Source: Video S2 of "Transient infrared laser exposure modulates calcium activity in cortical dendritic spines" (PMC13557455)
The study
The authors expose cultured primary cortical neurons (E18 tissue, 14-21 days in vitro) to brief 1875 nm infrared laser light, which heats the medium, and test whether this affects calcium signalling and F-actin in dendritic spines.

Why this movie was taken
It is a representative neuron given the multiple-exposure pulse-train protocol (PTME): five exposures 5 s apart, each a 500 ms train of 250 µs pulses at 200 Hz, with the protocol beginning 30 s into the movie. The neuron expresses the calcium indicator GCaMP8f (shown yellow; brighter when calcium rises). Top: confocal image with outlined measurement regions: soma (large red outline, left), one dendrite (long green outline) and the spines attached to it (small multicoloured outlines). Bottom: graph of mean intensity in these regions against time (min:s). Acquired at 7.5 Hz; the movie has about 180 frames, and the printed clock runs from 0.00 to 121.39 s. Scale bar 10 µm.

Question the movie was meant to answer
Does calcium signal in the soma, dendrite and individual spines change around the laser exposures, and if so where, when and for how long?

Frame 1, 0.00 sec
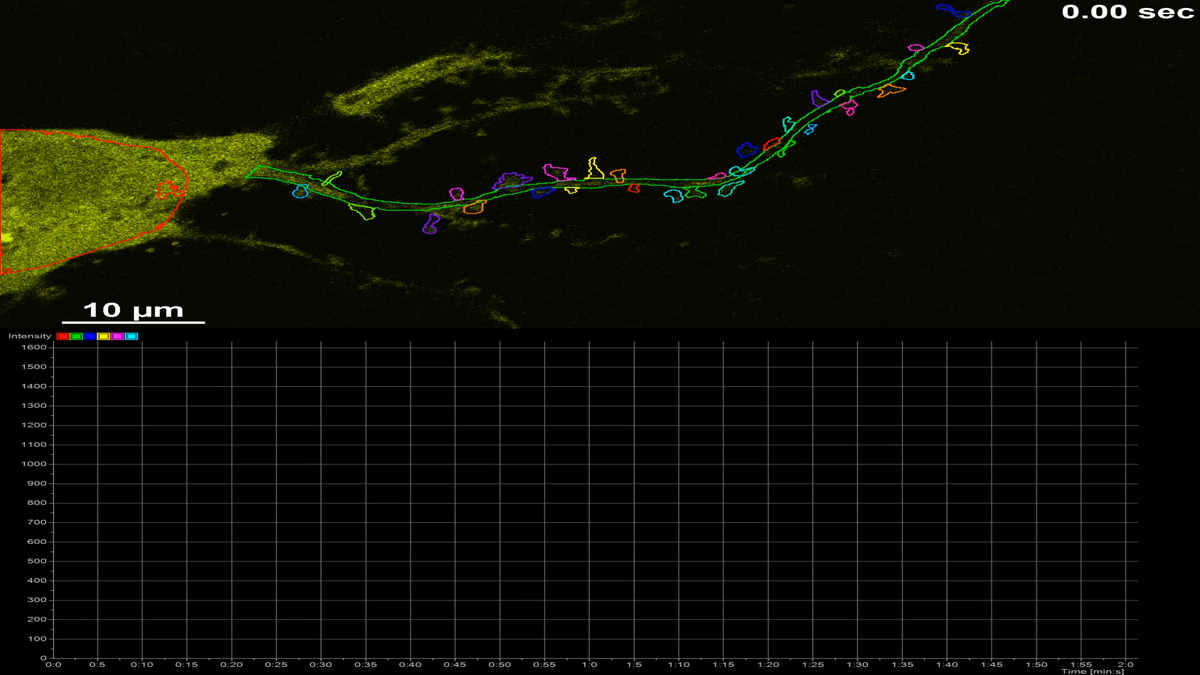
A cultured cortical neuron is at rest here, before any laser exposure. Its soma tapers into dendrites, and the measured dendrite carries dozens of outlined spines, the small protrusions that receive most excitatory synapses. The neuron normally holds cytosolic calcium near 100 nM by pumping it out of the cell and into the ER. Calcium enters spines through NMDA receptors and voltage-gated channels, and a spine's thin neck can keep a synaptic signal local. A back-propagating action potential or release from the ER can instead raise calcium across the dendrite and soma. GCaMP8f brightens within milliseconds to tens of milliseconds of calcium binding, so even at 7.5 Hz it should show which compartments respond, though barely their order.

The laser pulses will heat the water around the cell, starting at 30 s. In other work, such heating changes membrane capacitance, gates heat-sensitive channels or releases stored calcium; which of these might act here is open.

At present GCaMP8f is moderately bright in the soma and faint in the dendrite and spines, consistent with low resting calcium. The soma's greater brightness probably reflects its thickness and indicator content, so it does not by itself mean more calcium. The trace is still empty, so spontaneous activity cannot yet be judged.

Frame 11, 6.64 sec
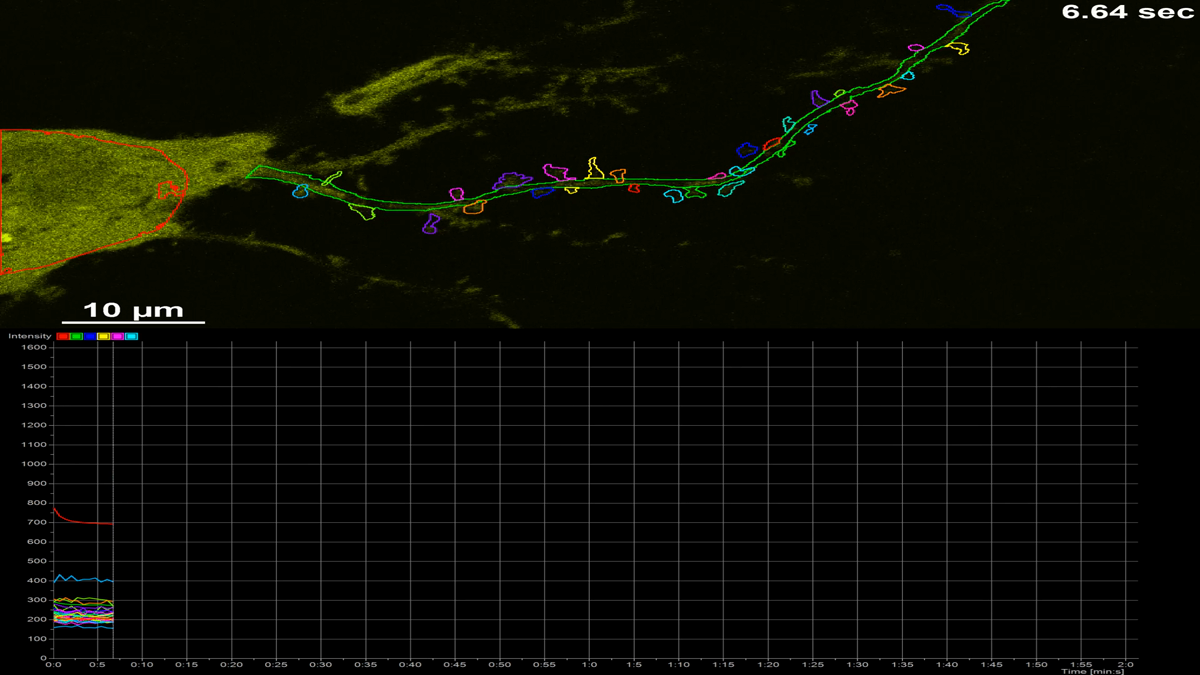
The neuron stays quiet through its first seven seconds of baseline. The dendrite and spine traces hold level, mostly at about 160-310 with one spine region near 400, and vary only by small flicker. No compartment shows a synaptic or action-potential-like calcium rise, so pumps and leak appear balanced.

The soma's GCaMP8f signal falls from about 770 to 700 within roughly 3 s, then flattens. Averaged together, the unmeasured processes dim by about 7-10% over the same seconds, a loss too small to stand out in single spine traces. A decline shared by thick and thin compartments fits the indicator entering a reversible dark state, or bleaching slightly, as scanning begins. The tail of an earlier calcium transient is less likely but not excluded.

Displayed time points are about 0.66 s apart, five times the 7.5 Hz acquisition interval, so brief spikes would be blurred or missed and the order of fast responses cannot be resolved.

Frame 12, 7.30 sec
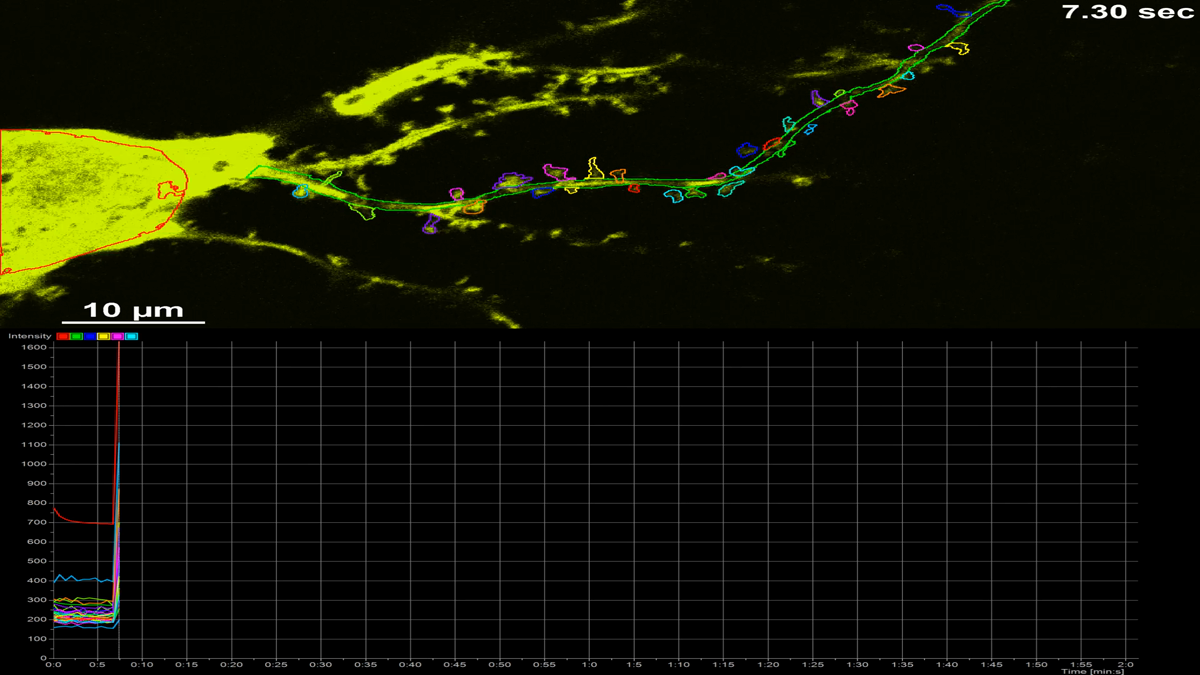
The neuron fires spontaneously: calcium rises throughout the cell within one 0.66 s step, about 23 s before the first scheduled laser exposure. Somatic GCaMP8f climbs from about 690 to at least 1600, where the graph cuts off, and the brightest spine region goes from about 400 to 1100. The dendrite, many spines and practically all the neighbouring unmeasured processes brighten too, while the cell-free background stays dark, which argues against a change in detector gain.

Such a wide, synchronous rise probably reflects a burst of action potentials driven by network input, opening voltage-gated calcium channels in the soma and dendrites, with NMDA receptors perhaps adding calcium in active spines. ER release could contribute. The sampling is too slow to show where it began. The dendrite brightens more strongly near the soma than distally, though thickness and focus may contribute.

This spontaneous activity means later rises cannot automatically be credited to the laser.

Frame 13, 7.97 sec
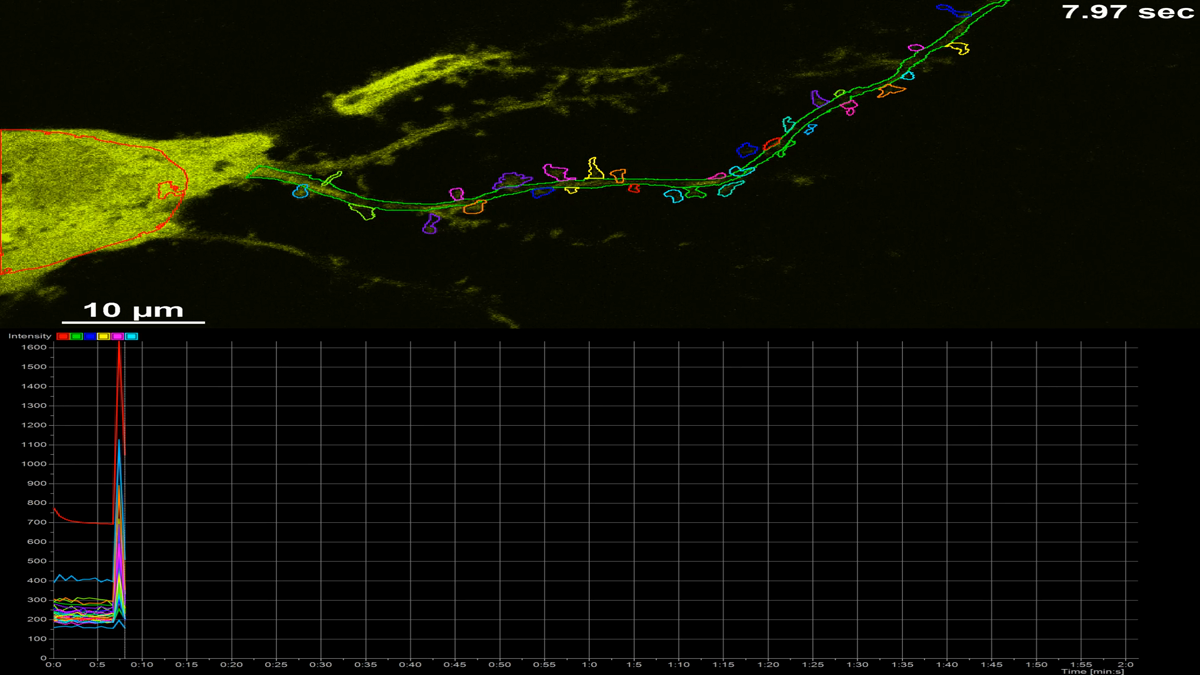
The neuron is already clearing the calcium from its spontaneous burst, so the influx was brief. Within one 0.66 s step, somatic GCaMP8f falls from its clipped peak (at least 1600) to about 1050, losing at least 60% of its rise, while the dendrite and spines dim most of the way to baseline. The unmeasured processes dim too. A prolonged depolarization or sustained ER release would be expected to hold the signal up longer, so this favours a short burst of action potentials.

The thin compartments appear to recover ahead of the soma, which stays well above its resting 690. Their high surface-to-volume ratio probably helps: plasma-membrane pumps, sodium-calcium exchange and ER uptake have less cytosol to clear. GCaMP8f normally dims well within a second once calcium falls, so the remaining somatic signal probably reflects residual calcium more than slow indicator. No spine visibly stays bright alone, giving no sign of a lingering local synaptic signal.

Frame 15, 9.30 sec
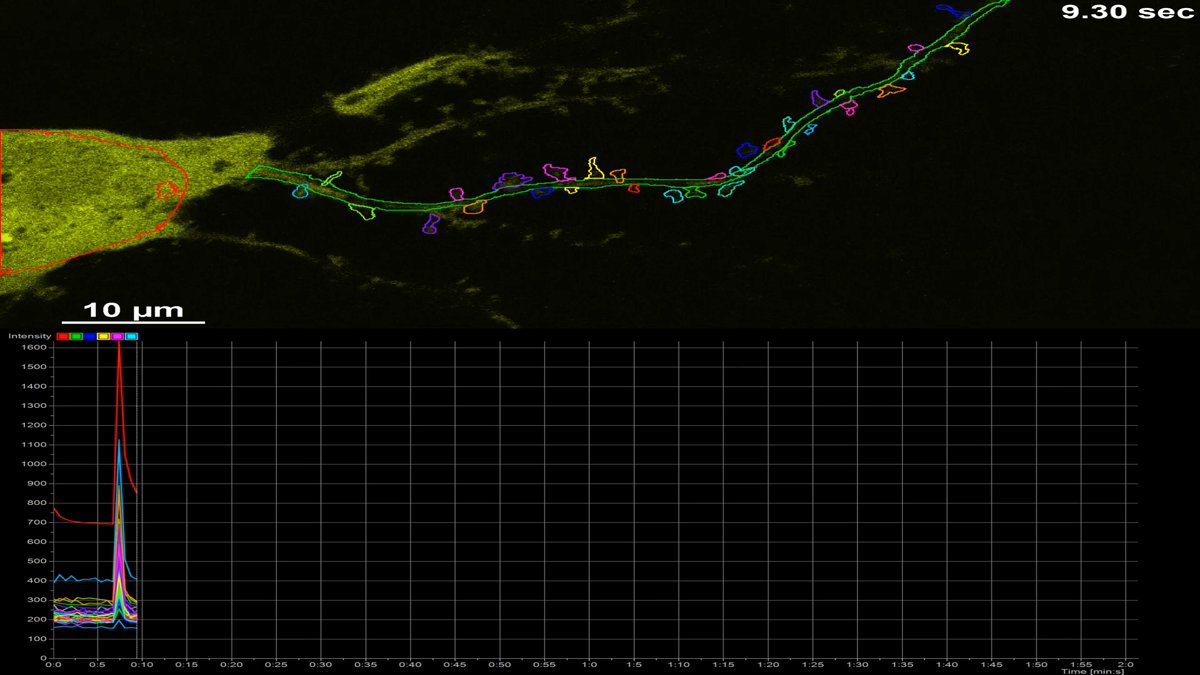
The neuron is finishing its recovery from the spontaneous burst, and its compartments now differ clearly. The dendrite and spines are back near rest about 2 s after the peak: the brightest spine region has returned to roughly 400 and the others have rejoined their baseline band. The unmeasured processes have nearly recovered as well. The soma, in contrast, still sits near 850, about 160 above its resting 690. Its decline is also slowing, with a loss of about 135 in the first 0.66 s and only about 65 in the next.

A fast drop followed by a slow tail fits pumps and exchangers removing the bulk of the calcium, then a large cytosolic volume draining through limited membrane. Calcium leaving buffers or mitochondria may prolong the tail, but the movie cannot show this.

This tail is confined to the soma, unlike the movie's first 3 s, when the thin processes dimmed slightly as well. That difference favours an indicator effect over residual calcium for the opening decline.

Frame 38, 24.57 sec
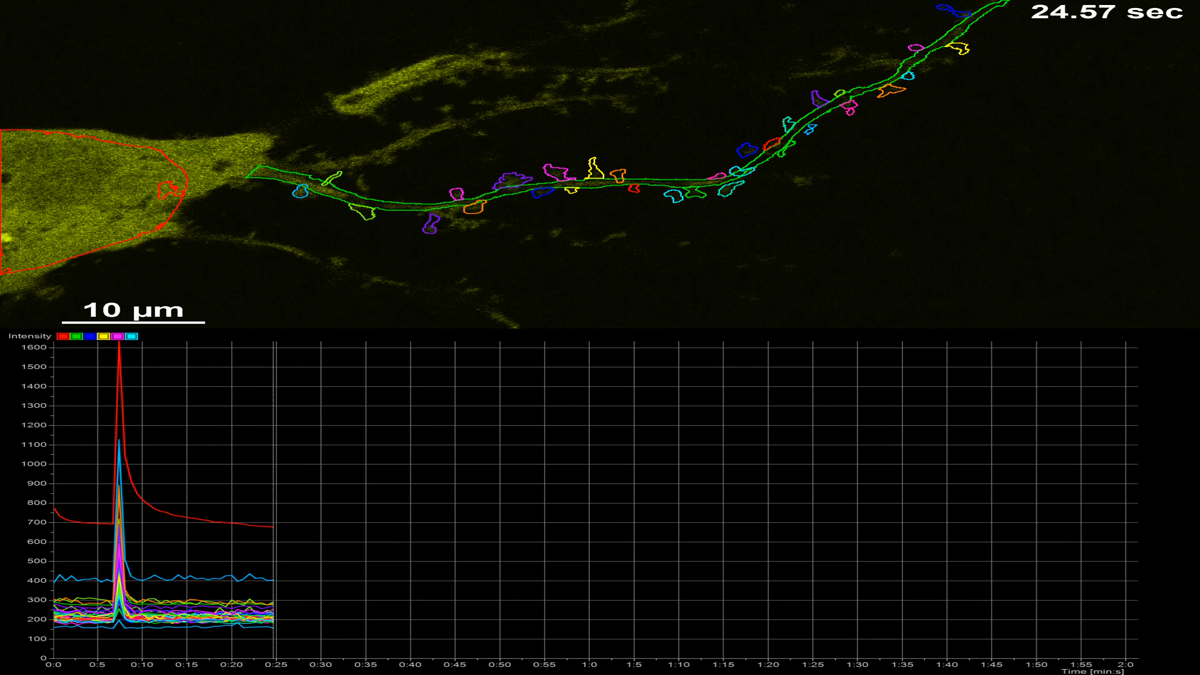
The soma spends about 14 s after the burst slowly clearing its remaining calcium, while the dendrite and spines stay at rest. Somatic GCaMP8f falls from about 850 to 760 by 12 s, 730 by 14.6 s and 700 by 19 s. It passes its pre-burst level of roughly 690 near 21-22 s and keeps drifting to about 678. Falling below that level suggests slight bleaching or resting calcium still settling, so the soma's baseline slopes gently downward.

The cell's visible anatomy also stays fixed: a broad dim nucleus lies within the soma, a thick neighbouring process is separated from the cell body by a dark gap, and that process looks hollow, with a bright rim. This is the resting optical section against which any later displacement of the cell can be judged.

No second burst or isolated spine rise appears. The neuron approaches its first exposure, about 5 s away, quiet but known to fire spontaneously.

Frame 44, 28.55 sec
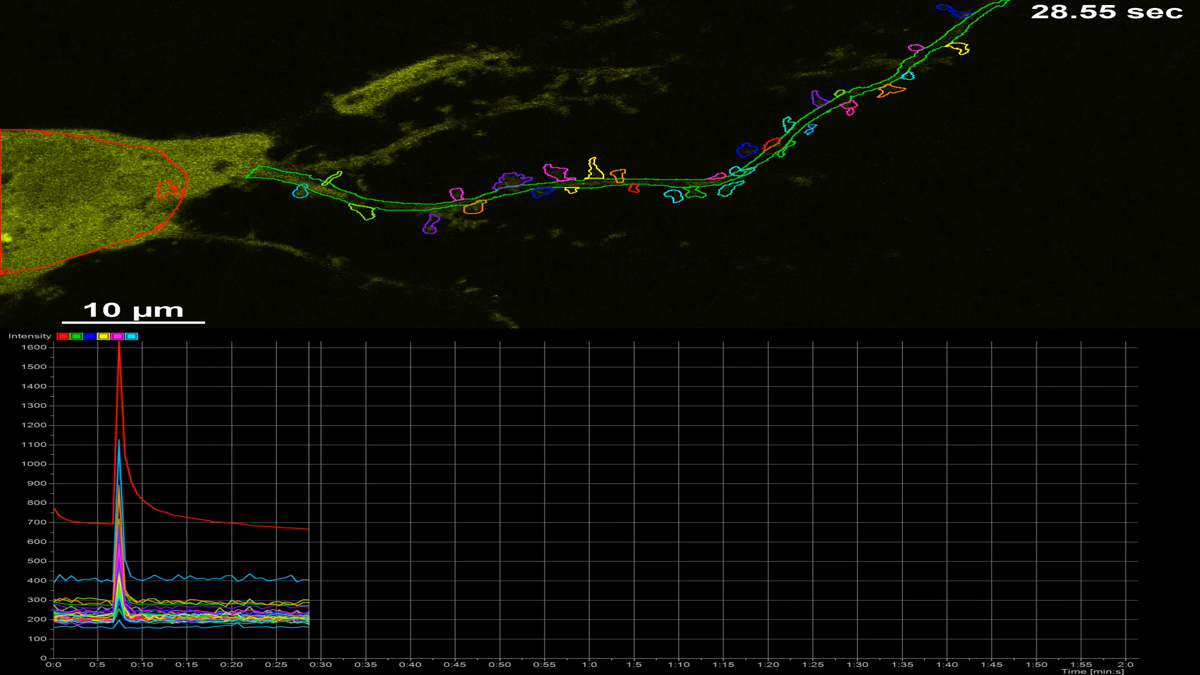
The neuron stays quiet for these 4 s, with no second burst and no isolated spine event, so it reaches the first scheduled exposure about 1.5 s from now near rest. The dendrite and spines hold their earlier levels: the brightest spine region stays near 400-410 and the rest at about 160-300, within their usual flicker.

The soma alone keeps drifting down, with GCaMP8f slipping from about 678 to 667, already below its pre-burst 690. That slow, smooth loss fits mild bleaching or resting calcium still settling, and the movie cannot yet separate them. A laser effect on the soma must therefore be judged against this gentle slope.

One burst in 28 s is too few to give a firing rate, so a single rise near an exposure could be coincidence; repeated rises at the 5 s spacing would be stronger evidence. Heating itself can also dim fluorescent proteins, so a brief cell-wide dip need not mean calcium fell.

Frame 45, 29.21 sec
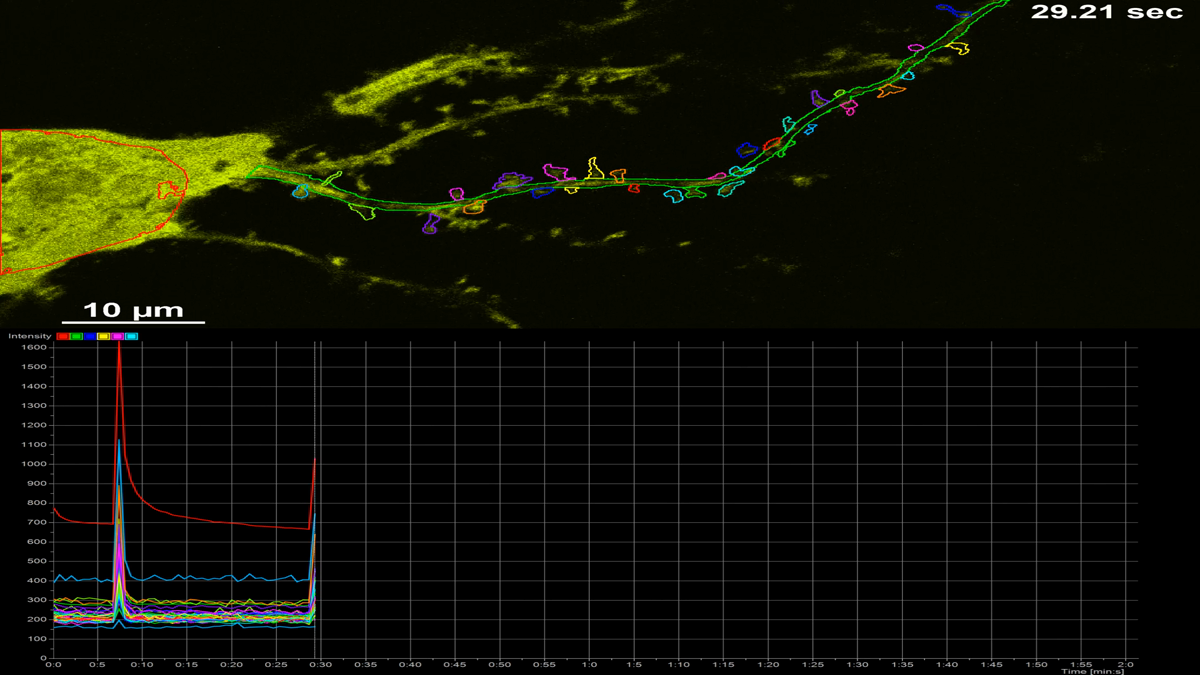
The neuron raises calcium throughout the cell again, within one 0.66 s step and about 0.8 s before the nominal first exposure. Somatic GCaMP8f climbs from about 667 to 1030 and the brightest spine region from about 400 to 750; the dendrite, most spines and unmeasured processes brighten too, while the cell-free background stays dark. As in the first burst, the dendrite responds most visibly near the soma.

This pattern fits another action potential burst opening voltage-gated calcium channels, with the distal dendrite perhaps less strongly invaded. The rise is so far about half that of the earlier burst in the bright spine and at most 40% in the soma, so either fewer spikes fired or the rise is still under way.

By the printed clock this is spontaneous. However, a timing offset under a second would let the first laser train be the cause, so one event cannot decide. What happens 5 s from now, and every 5 s after, will be more telling.

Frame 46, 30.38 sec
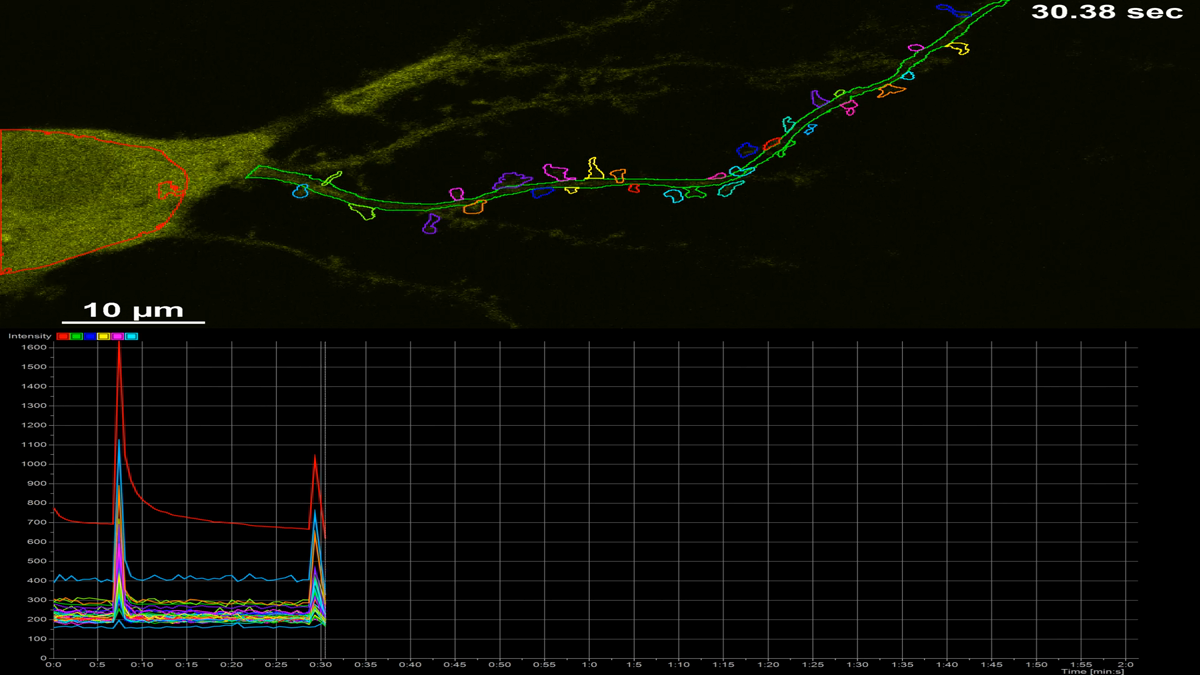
The neuron ends its second calcium rise abruptly, with its GCaMP8f signal falling below rest just as the first laser exposure is due. Somatic signal drops from about 1040 to 620 within 1.2 s, undershooting its pre-event 667, whereas after the first burst it was still about 160 above rest at 2 s. The spines, dendrite and unmeasured processes dim below rest too.

Pumps alone are unlikely to clear the soma this fast. The visible anatomy also changes: the thick neighbouring process, until now separated from the soma by a dark gap, joins it through a faint bridge, its hollow core fills in and the soma looks smoother. That process is therefore probably this neuron's own dendrite, and the optical section has probably shifted. Heated water bends light, and in other cultured cortical neurons infrared exposure gives brief negative fluorescence deflections by thermal lensing [PMC13481085]. Thermal dimming of the indicator may add to it, so the dip need not mean that calcium fell below rest.

The clock advances 1.17 s here instead of 0.66 s, perhaps marking the pulse train. A rise before that skip and a dip after it favour a spontaneous burst.

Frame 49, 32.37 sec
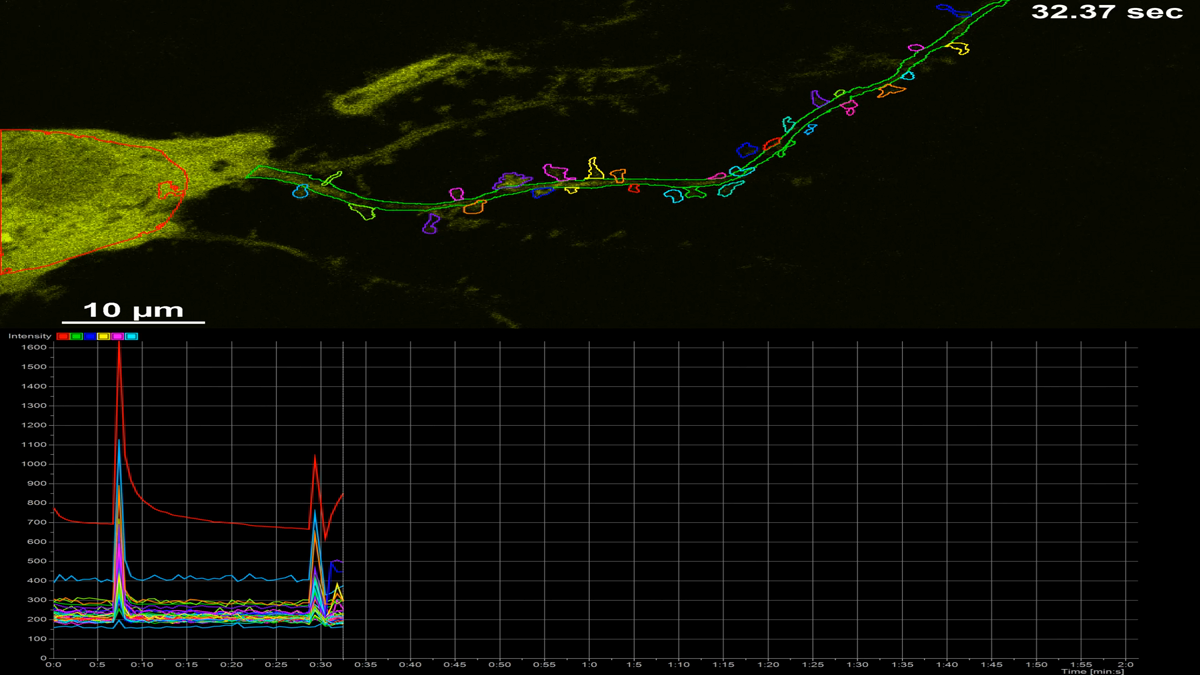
The soma gains calcium signal steadily after the first laser exposure, unlike either burst: GCaMP8f climbs from about 620 to 740, 800 and then 850 over 2 s, well above its earlier 667. The cell is back in its resting optical section from 31.0 s, with the thick dendrite again hollow and separated from the soma as in baseline, so restored focus cannot by itself explain a rise beyond rest. The cytoplasm brightens more than the nucleus, and the thick dendrite stays near its resting level apart from a brief flare at 31.7 s. Slow calcium entry or ER release centred on the soma is therefore probable, with residual burst calcium adding to it. In other cortical neurons, infrared pulses raise basal calcium even without external calcium, implicating internal stores [PMC13481085]. Sharper organelles leave room for a small focus contribution.

Two neighbouring spine regions at mid-dendrite jump to about 470-500 and stay bright, while another peaks near 380 and falls; the adjoining dendrite brightens in a patch. The same spots lit up in both bursts, so these are probably local calcium signals in known spines, from synaptic input or stores.

